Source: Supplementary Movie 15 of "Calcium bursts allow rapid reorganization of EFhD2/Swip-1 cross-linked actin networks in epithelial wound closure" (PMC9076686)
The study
The authors examine what the calcium-binding, EF-hand-containing actin-binding protein EFhD2/Swip-1 does to actin filaments, using purified proteins, Drosophila macrophages and epidermis, and mouse melanoma cells.

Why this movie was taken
It is a cell-free test with purified proteins, watching actin assemble by TIRF microscopy, which images only a thin layer at the glass surface. The label in the frames reads actin + Arp2/3 + WAVE2-VCA + Swip-1. Arp2/3 nucleates branched actin; WAVE2-VCA is a fragment of a protein that activates Arp2/3. In the paper's TIRF assays 10% of the actin carries the dye ATTO488, so the grey-to-white signal is actin; the other proteins are not seen. One panel. The printed clock runs from 00:00 to 25:00, probably min:sec as in the paper's other TIRF movies, about 6 s per frame. There is a scale bar, but its length is not stated for this movie. Protein concentrations and the calcium condition are not given in the available text, nor is it explicit whether Swip-1 here is the fly protein.

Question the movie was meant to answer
How do actin filaments grow and arrange themselves over time when Swip-1 is present together with Arp2/3 and its activator?

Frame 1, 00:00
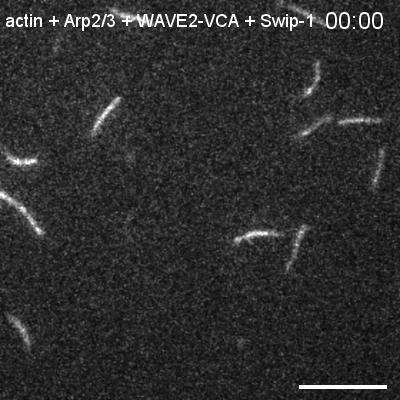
Purified actin is assembling here without any cell around it. ATP-actin monomers nucleate slowly on their own, but a nucleus, once formed, elongates mainly at its barbed end. Arp2/3, switched on by the VCA fragment, which also delivers an actin monomer, binds the side of an existing filament and starts a daughter at roughly 70 degrees. Because each new branch offers more side for further branching, growth in this system is normally autocatalytic. Swip-1 is an EF-hand actin-binding protein, and related work on EFhD2 reports filament bundling. The test is whether filaments still elongate and branch with Swip-1 present, and whether the network is held together or rearranged.

Assembly has already begun at clock zero: about ten short, separate filaments lie near the glass, so nucleation happened before recording. Nearly all are unbranched, as expected while there is little mother filament for Arp2/3 to use; one has a faint side nub that could be a nascent branch, but noise is as likely. Some filaments are brighter than others, perhaps because they lie closer to the glass or are paired, and one frame cannot separate these. Their gentle curves fit thermally bent, loosely held polymers. Neither Swip-1 nor Arp2/3 is visible, so their actions must be inferred from the actin.

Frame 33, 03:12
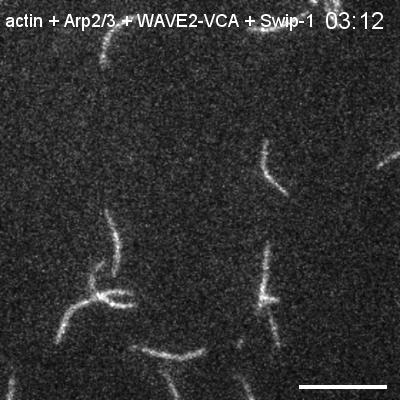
Filaments are elongating and have begun to link to one another, apparently more by crosslinking than by branching. Most have grown roughly one and a half to twofold while their number has changed little, so monomers are mainly adding to existing ends; the barbed end probably takes most of them, though polarity cannot be read here. Within the first half minute two filaments met at the left and stayed joined as they drifted. The angle between them kept changing, from a T to an X to arms lying side by side, and one filament extended past the junction. An Arp2/3 branch would hold its daughter's pointed end at a fairly fixed angle, so a pivoting crosslink, probably Swip-1, fits better. A second daughter branch at the same spot remains possible. Another pair nearby changes angle in a similar way. No unambiguous, stable branch near 70 degrees has appeared, and the drifting shows that the filaments are only loosely held to the glass.

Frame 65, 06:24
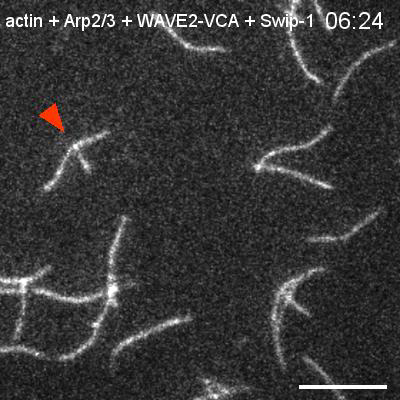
Arp2/3 now appears to branch filaments with Swip-1 present, while crosslinking continues in parallel. On the filament the authors mark from 04:24, a short stub projects from the side; it drops out of view at 05:06 and is back at the same place from 05:12. A separate short fragment drifts nearby until 05:06, but both are visible together at 04:24 and 04:30, so the first stub is not simply that fragment. From 05:24 to 06:24 it lengthens by about a fifth, as expected if Arp2/3 anchors the daughter's pointed end and its free barbed end takes monomers. Its angle to the mother's longer side is roughly 65 to 95 degrees as the mother bends, compatible with a branch near 70 degrees, though capture of a short filament at 05:12 cannot be ruled out. The growing side arm in the cluster to its lower right may be another branch.

The linked pair behaves differently: a third filament touched its end from about 03:24 and was joined by about 04:12, the pair's filaments lay side by side by 05:00, then splayed apart by 06:24 while still joined at a bright node. Such reversible alignment suggests weak, flexible crosslinks that bind and release, probably Swip-1. Filaments elsewhere kept elongating, so crosslinking does not visibly stop growth.

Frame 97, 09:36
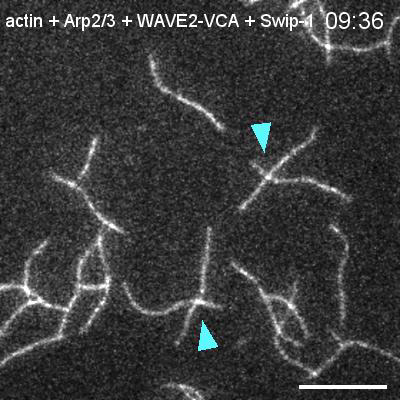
Crosslinking now gathers separate filaments into a loose network, and it takes in the probable Arp2/3 branch. The branch tumbled, yet its daughter stayed on the same part of the mother and lengthened by about three-quarters. The mother's shorter side kept its length while the longer side grew by nearly half, as expected if the shorter side ends in the slow pointed end. By about 09:06 the mother's growing end was caught by the tip of the lower-left cluster, and it has stayed joined.

The other marked junctions act differently. A drifting filament was caught end-on by the lower-left cluster at 07:06; its partner stayed with it when the two came away from the cluster by about 08:54, and the V or Y opened into an X as ends projected past the contact. The V-shaped pair nearby appeared to separate at 06:36, met again by 07:00, lay side by side, then crossed. Contacts that pivot, let go and re-form fit dynamic crosslinks, probably Swip-1, though chance overlap could explain brief ones.

Parallel filaments in the cluster opened into bridged loops rather than tight bundles. The side arm I suggested as a second branch folded against its neighbours and splayed again, so it is now less certain.

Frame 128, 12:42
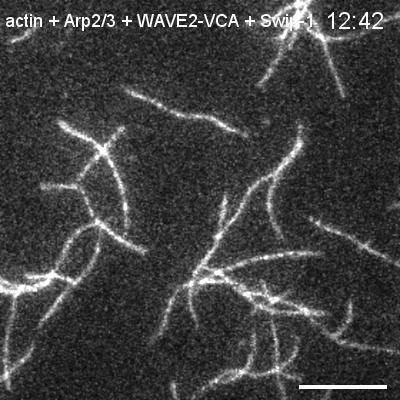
The filaments are now being joined into a larger network with short aligned stretches, and they keep elongating within it. The lower X-shaped pair met the end of the looped cluster beside it by about 10:06 and stayed joined as the contact changed from an open triangle to a compact junction. The upper X pivoted until two arms lay side by side, and by 12:42 it overlaps this cluster too. Bright strands in the lower-left and right clusters show neighbouring filaments lying together, but the lower-left ones have partly opened again by 12:42, so alignment is not the same as a lasting bundle.

The probable Arp2/3 branch persists, its mother still held by the lower-left cluster and its daughter about 1.5 times as long as at 09:36. The daughter overlapped the free filament end-to-end at 11:42 and 11:48 but was apart by 11:54, so not every contact holds. At 11:54 another filament appeared across the daughter, too quickly for growth, so it probably settled from solution. It has stayed joined to the daughter while pivoting widely, as a flexible Swip-1 crosslink would allow. One daughter thus carries both a fixed base and a movable contact.

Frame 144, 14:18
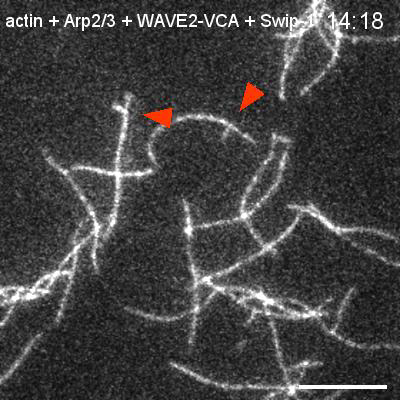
Arp2/3 is probably still starting branches inside a network that Swip-1 may hold together by reversible crosslinks. On the free filament, a stub faintly hinted at 13:48 is clear by 13:54 and stays near the same end at 14:18, as expected for a newly nucleated daughter. A nub near the upper end of the filament that settled across the older daughter, first hinted at 13:48, is clear at 14:18. Both are too short to prove branching, since captured fragments would look alike.

The older branch, marked from 04:24, still holds. Its daughter springs from the same place on its mother, whose short side has not changed length, and has grown to nearly four times its length at 05:24. The daughter runs on past the settled filament, so the X is a probable Arp2/3 daughter crosslinked to a newcomer. Their crossing point moved outward along the daughter by about half between 12:24 and 13:30, so this link slides or rebinds while the base stays put.

On the right, aligned filaments splayed by 13:00 into crossing strands and bridged loops. The network still expands: that cluster's arm met the filament to its right by about 13:48, and two strands there now lie partly side by side. The free filament's other end touched the X at 13:00, left, and has met it again.

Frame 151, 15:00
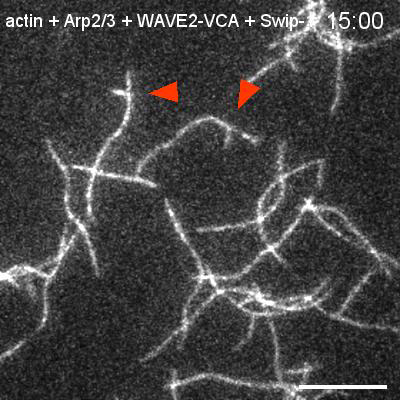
Arp2/3-type branching now looks more secure, while other contacts keep forming and breaking. Both newly marked stubs stay at the same places on their mothers as these bend and flip, as anchored pointed ends should. The stub on the free filament is perhaps a quarter to a third longer than at 14:12, but under a minute is too short to read growth confidently. The one on the filament crossing the older daughter looks more acute in some frames, probably because it tumbles out of the image plane. Branching fits both better than captured fragments. The older daughter, the other half of the X, also keeps its base on its own mother.

The other contacts are transient, as expected for reversible Swip-1 crosslinks. The free filament touched the looped cluster at 14:30 and 14:36, then left; its other end re-met the X at 14:54, and the contact shifted inward by 15:00. The X's lower arms lay almost together at 14:48 before reopening, so the link between the older daughter and the crossing filament pivots freely. A longer-lived bridge beside the looped cluster let go by 15:00. At lower left, two filament ends came into line by 14:24 and stayed roughly so, but a dim gap returns, so joining is not established.

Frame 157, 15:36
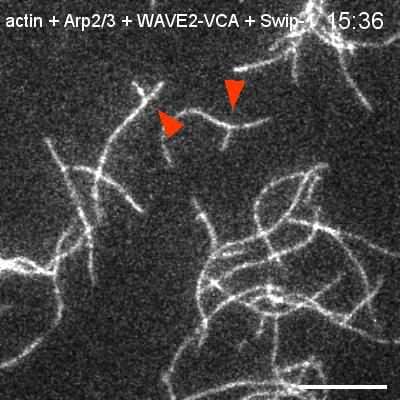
Both newly marked junctions keep behaving as Arp2/3-anchored branches, while the crosslinks around them keep exchanging partners. Each daughter stays at its own site as its mother arches, flips and swings, and each is slightly longer, though 36 seconds leaves this near the limit of reading. The free filament's branch angle is not constant: against its shorter arm it appears about 50 to 130 degrees as the mother bends at the junction. Tumbling out of the image plane could explain part of this, so its fixed position is stronger evidence than its angle. A faint new nub near the tip of the upright filament by 15:24 could be another nascent branch.

The free filament let go of the X by 15:06 and has stayed apart. The lower end of the X's crossing filament touched the older daughter's mother at 15:06 and 15:12, closing a small triangle, then swung off. In the looped cluster, a small eye-shaped gap opened into a large loop as its crossing moved outward, and the paired strands beside it splayed. One arm now meets the upright filament. Probably Swip-1 crosslinks unbind and re-form under thermal motion, remodelling the network without dispersing it.

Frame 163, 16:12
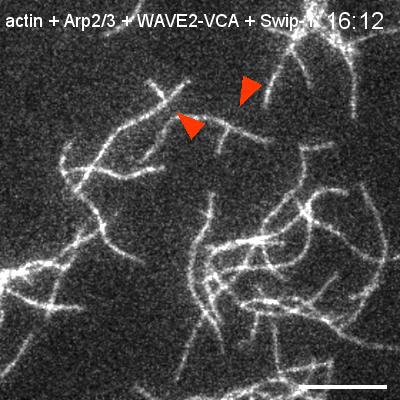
The looped network is being loosened and rewired while the probable Arp2/3 branches stay anchored. Each marked daughter keeps its place on its mother through repeated bending and swinging. The free filament's branch lies roughly 60 to 90 degrees from the shorter arm. Neither marked daughter lengthens beyond frame-to-frame variation, but both mother ends beside them are longer, so these are probably barbed ends still adding monomers. The nub near the upright filament's tip recurs at the same site, strengthening its reading as a nascent branch.

Other contacts reorganise within seconds. The X's crossing filament swings its lower part onto the older daughter's mother by about 15:54, and this second contact then persists. It closes a small triangle whose sides are mother, daughter and crossing filament, probably with an Arp2/3 junction at one corner and crosslinks at the other two. In the looped cluster, the large loop stretched, then opened at its far end by 16:12, and the outermost filament swung away with a free end. Strands beneath the opened loop drew together into a brighter band. Probably Swip-1 crosslinks release under thermal bending and rebind wherever filaments meet. The long arm appearing at lower left by 15:48 probably swung into the imaged layer, as growth could not be that fast.

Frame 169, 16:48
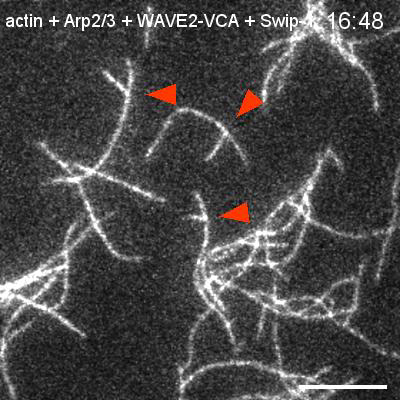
Arp2/3 has probably started another branch, near the tip of the upright filament, while existing daughters grow. The faint nub I called nascent drops out at 16:24 but returns at 16:30 and keeps its place through the mother's sharp bending, now projecting clearly side-on. Its extra length at 16:48 is only one frame, so growth there is unproven. The daughters on the free filament and on the X's crossing filament are now each roughly a quarter to a third longer than at 16:12, and about twice as long as at 15:00, so monomers are clearly adding to them. The free filament's branch swings between about 70 and 115 degrees against the shorter arm, so its angle remains a weaker guide than its fixed base.

Meanwhile the probable Swip-1 crosslinks bind in some places and release in others. In the looped cluster the curved upper arm folded alongside its neighbour by 16:24, while the outermost filament stays detached from the lower strands. A trailing filament below the upright one met the bottom network by about 16:24 and has stayed joined, connecting two clusters.

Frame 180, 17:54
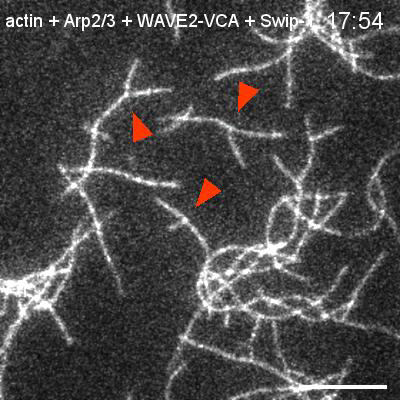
Arp2/3's probable branches stay anchored while the linked filaments around them keep swapping partners. The three newer daughters hold their sites as their mothers bend and swing, and the older daughter still springs from its own mother beneath them. On the free filament and on the X's crossing filament, the mother ends beside the branch now look about a third longer and the daughters only slightly longer, so monomers are probably still adding at those ends. The upright filament's daughter has not lengthened, so the extra length at 16:48 was not growth.

The free filament now offers an internal contrast. A short drifting filament meets its other end by 17:30, crosses it at 17:42 and lies at a shallower angle by 17:54, as a flexible Swip-1 crosslink would allow, though chance overlap is possible. Other contacts are briefer: the older daughter's growing end, which forms the X's right arm, meets the upright filament at 17:06 and 17:12 and is free by 17:24, and the free filament touches the looped cluster only around 17:42.

That cluster folds into rounder loops. A small nub on the crossing filament from 17:24 projects to both sides by 17:54, favouring a captured fragment over a branch.

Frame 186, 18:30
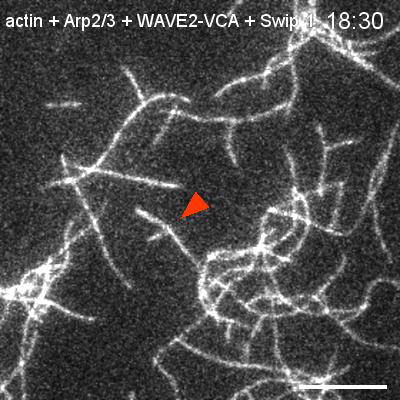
Flexible capture and anchored branching now separate more clearly on the free filament. The short filament captured at its left end stays attached but pivots from roughly perpendicular at 18:00, through an oblique cross, to an arm hanging almost from the end by 18:24. Such persistence makes chance overlap less likely and favours a mobile crosslink, probably Swip-1. The probable Arp2/3 daughter farther along keeps its site and direction much better as its mother bends, and it is longer by about a fifth. The daughters on the crossing filament and the upright filament also hold their places. The older daughter keeps its base too and is now more than five times its length at 05:24.

The nub on the crossing filament is gone by 18:00, when a short filament of similar length drifts beside it, later moving freely. This is probably the released fragment, supporting capture rather than branching.

The free filament briefly meets the crossing filament's upper tip at 18:18, while its other end joins the strand hanging from the upper network by 18:30, so crosslinks may now be linking it to a larger assembly.

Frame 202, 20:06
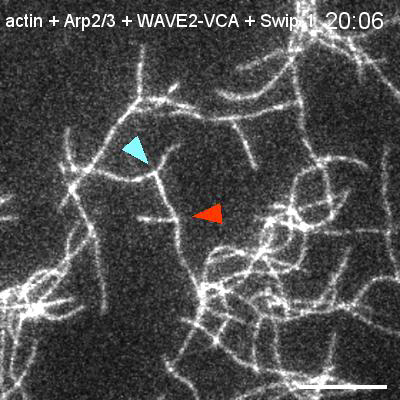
Three side arms now elongate together while staying at fixed sites, a strong sign that Arp2/3 branching and barbed-end growth continue with Swip-1 present. The marked daughter beside the looped cluster lengthens to nearly twice its 18:30 length. It swings around 70 degrees to the mother's free tip, and that tip segment also lengthens, matching Arp2/3 geometry if the tip is the barbed end. The daughter on the filament crossing the older branch grows by about half, and the free filament's daughter by about a fifth.

Growth and thermal swinging bring these filaments within reach of new partners. The older daughter, still rooted on its mother at the left, is now long enough to reach the upright filament. Its end met the upright tip at 19:12 and about 19:24 and let go each time, was apart at 19:48, then met it again at 20:00. At 20:06 the newly marked contact joins them, with the older daughter's end projecting beyond. The bend there suggests attachment, probably through Swip-1, linking two branched filaments, but two frames cannot exclude overlap. Higher up, the free filament's left end has overlapped the crossing filament's upper end from about 18:48, and another upper strand now meets the looped cluster, perhaps linking the networks.

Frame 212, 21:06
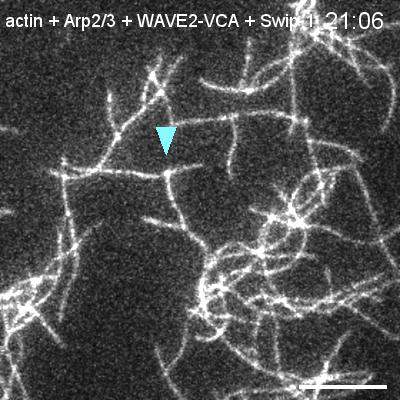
The new contact between the older daughter and the upright filament behaves as a flexible crosslink, probably made by Swip-1, while Arp2/3's daughter beside it stays anchored. The joined filaments remain together for the whole minute, which makes the chance overlap I allowed for at 20:06 less likely. The projection beyond the contact, which is the older daughter's own end, swings from nearly in line with the upright filament to roughly perpendicular. The distances from this contact to the marked daughter's base and to the older daughter's base hardly change, so the link pivots without obvious sliding on either filament. The marked daughter holds its site but barely lengthens. The free filament's daughter also keeps its place and is about a tenth longer.

Other links exchange faster. The free filament's left end has separated from the crossing filament's cluster by 20:36, touches it at 20:48, parts at 20:54 and meets it again at 21:06. A drifting filament is caught end-on by the crossing filament at about 20:30 and stays. A long arm meeting the curved strand above arrived too quickly for growth, so it was probably captured. By about 20:48 the upright filament's lower part meets the looped cluster nearer the daughter, perhaps as neighbouring filaments align.

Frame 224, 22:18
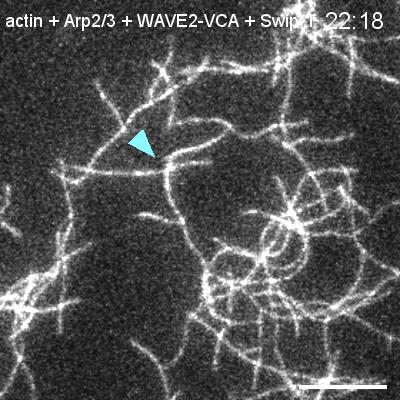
The marked crosslink, probably held by Swip-1, keeps pivoting and becomes a meeting point for more filaments. The older daughter's end beyond it swings up against the left end of the free filament by 21:18, stays there at 21:30 and has let go by 21:48. The free filament's own Arp2/3 daughter then bends toward the node: its tip touches the projecting end at 21:48, meets it again around 22:06 and reaches the node at 22:18, partly alongside it. This closes a loop, though one frame cannot separate binding from overlap. At 21:54 to 22:06 the older daughter runs straight through the node, while the upright filament ends in a short nub above it, so two filaments cross there.

The probable Arp2/3 branches keep their bases, so thermal bending of daughters that have grown long probably brings them to new partners. The marked one beside the looped cluster lengthens only slightly. Higher up, the crossing filament's upper end met the curved strand at 21:30, parted, and now overlaps its end, perhaps bridging two networks. The filament caught end-on lower down still hangs from the crossing filament.

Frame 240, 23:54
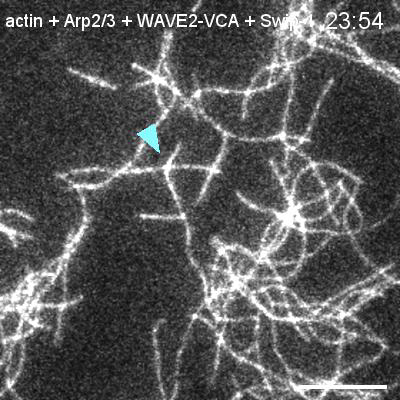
The marked crosslink, probably made by Swip-1, now relays connections onward to the free filament, while Arp2/3's branches stay anchored. The free filament's daughter, which closed the loop at 22:18, has let go of the node by 22:36, so that binding was brief. By 22:48 the older daughter's end beyond the node reaches that arm's middle. The two part around 22:54, meet again by 23:06, and from 23:24 stay joined partway along to 23:54, as a rebinding or sliding crosslink would. The arm's tip also touches the upright filament around 23:00 to 23:06 and 23:36 and releases each time.

The older daughter's end beyond the node has lengthened since 21:06, and the upright filament's nub above it grows modestly. The marked daughter holds its site near 70 degrees without clear lengthening, although filaments around it keep growing.

To the left, the crossing filament's contact on the older daughter has moved outward to nearly twice its earlier distance from the daughter's base, while its lower end stays on the mother, opening an eye-shaped gap between them. The base itself does not move. The filament caught end-on at 20:30 drifts free by 22:30, so some contacts last only a couple of minutes.

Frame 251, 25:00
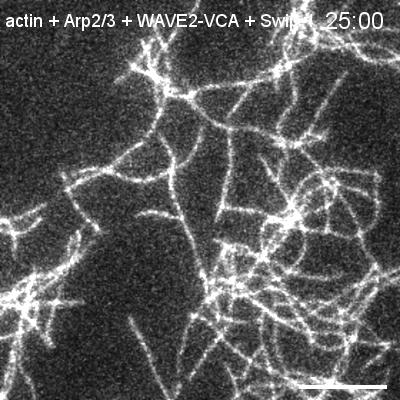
The network ends the movie still growing and still exchanging contacts, consistent with Arp2/3 branching alongside reversible crosslinks, probably made by Swip-1. The crosslink between the older daughter and the upright filament outlasts its onward connection: the older daughter's end slides up the free filament's daughter by 24:18, lets go by 24:24, then curls upward while the node holds. The node has now persisted for about five minutes, at nearly unchanged distances from the branch bases on both filaments, while its arms change direction. This favours a flexible, non-sliding crosslink over chance overlap.

The marked daughter keeps its base with little lengthening. The free filament's daughter lengthens by about a fifth, and the upright filament's end above the node also grows, so monomers are still adding. That daughter's tip meets another filament from the bright cluster at 24:30 and repeatedly to 25:00, so a further link may be forming. To the left, the crossing filament's contact has moved back toward the older daughter's base.

Above, a drifting filament joins the left cluster by about 24:36, and neighbouring strands draw into a brighter band. The strand toward the lower-left cluster appears to loosen by 24:48. Without a Swip-1-free comparison here, its specific contribution remains inferred.

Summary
Purified actin elongates from filament ends, and two kinds of junction turn the filaments into a network. Arp2/3, activated by VCA, anchors daughters on mother filaments. A second, flexible junction, probably made by Swip-1, joins filaments that thermal motion brings together.

At 00:00 about ten short, separate filaments were present. By 03:12 they had grown one and a half to twofold, and some had met and pivoted together. Loose clusters formed by 09:36 and shared short aligned stretches by 12:42. A probable branch, marked from 04:24, kept its base to the end; its daughter grew about sevenfold between 05:24 and 25:00, while the mother's short, probably pointed-end side stayed the same length to 15:36. Two more appeared from about 13:54 and another was clear by 16:48. A filament that landed across the oldest daughter at 11:54 stayed linked to it, but the crossing point moved. Other contacts formed and released within seconds to minutes. From 20:00 the oldest daughter was also linked to a second branched filament, and that node lasted to the end. By 25:00 dense looped clusters were connected by long strands, with empty space between them.

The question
Partly answered. With Swip-1 present, filaments keep elongating, probable Arp2/3 branches arise and persist, and separate filaments join into a looped, continually rearranging network with some aligned strands. Branching is best shown at 05:24–11:36 and 13:54–20:06, where side arms keep their bases and lengthen. Flexible linking is best shown at 20:06–25:00, where the marked node holds while its arms change direction. Growth of the whole network is clear from comparing 00:00, 12:42 and 25:00.

The movie alone cannot show that Swip-1 makes the links, or whether it changes elongation or branching rates. The paper's Movie 5 supports the first point: without calcium, actin alone grew mainly as separate filaments, while 0.1 or 1 µM Swip-1 gathered filaments into clusters. That test had no Arp2/3, and conditions may differ. Matched movies without Swip-1, without Arp2/3, and with known calcium are still needed.

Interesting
1. Crosslinks differ in lifetime and mobility. Some contacts last seconds; the filament on the oldest daughter stayed for 13 minutes while its crossing point wandered, perhaps because it gained a second contact on the mother; the marked node lasted five minutes at fixed sites on both filaments. Fixed nodes may contain more Swip-1 molecules. I am confident of the difference but unsure of the cause. Fluorescent Swip-1, counted at each node over a range of concentrations and calcium levels, would test it.

2. The marked daughter nearly doubled in length between 18:30 and 20:06, then grew only about a tenth from 20:42 to 25:00, while the free filament's daughter grew by more than half. Its end may have been blocked or tilted out of the imaged layer. I am fairly sure of the slowdown. Two-colour actin added in sequence, with depth-resolved imaging, would separate these explanations.

3. Filaments in the clusters curve into rounded loops, whereas strands between clusters run straighter (20:06, 25:00). Crosslinks may trap thermal bends and store elastic energy. I am fairly sure of the loops but only guessing at stored energy. Cutting a loop with a laser should make it spring open if so; curvature could also be compared without Swip-1.

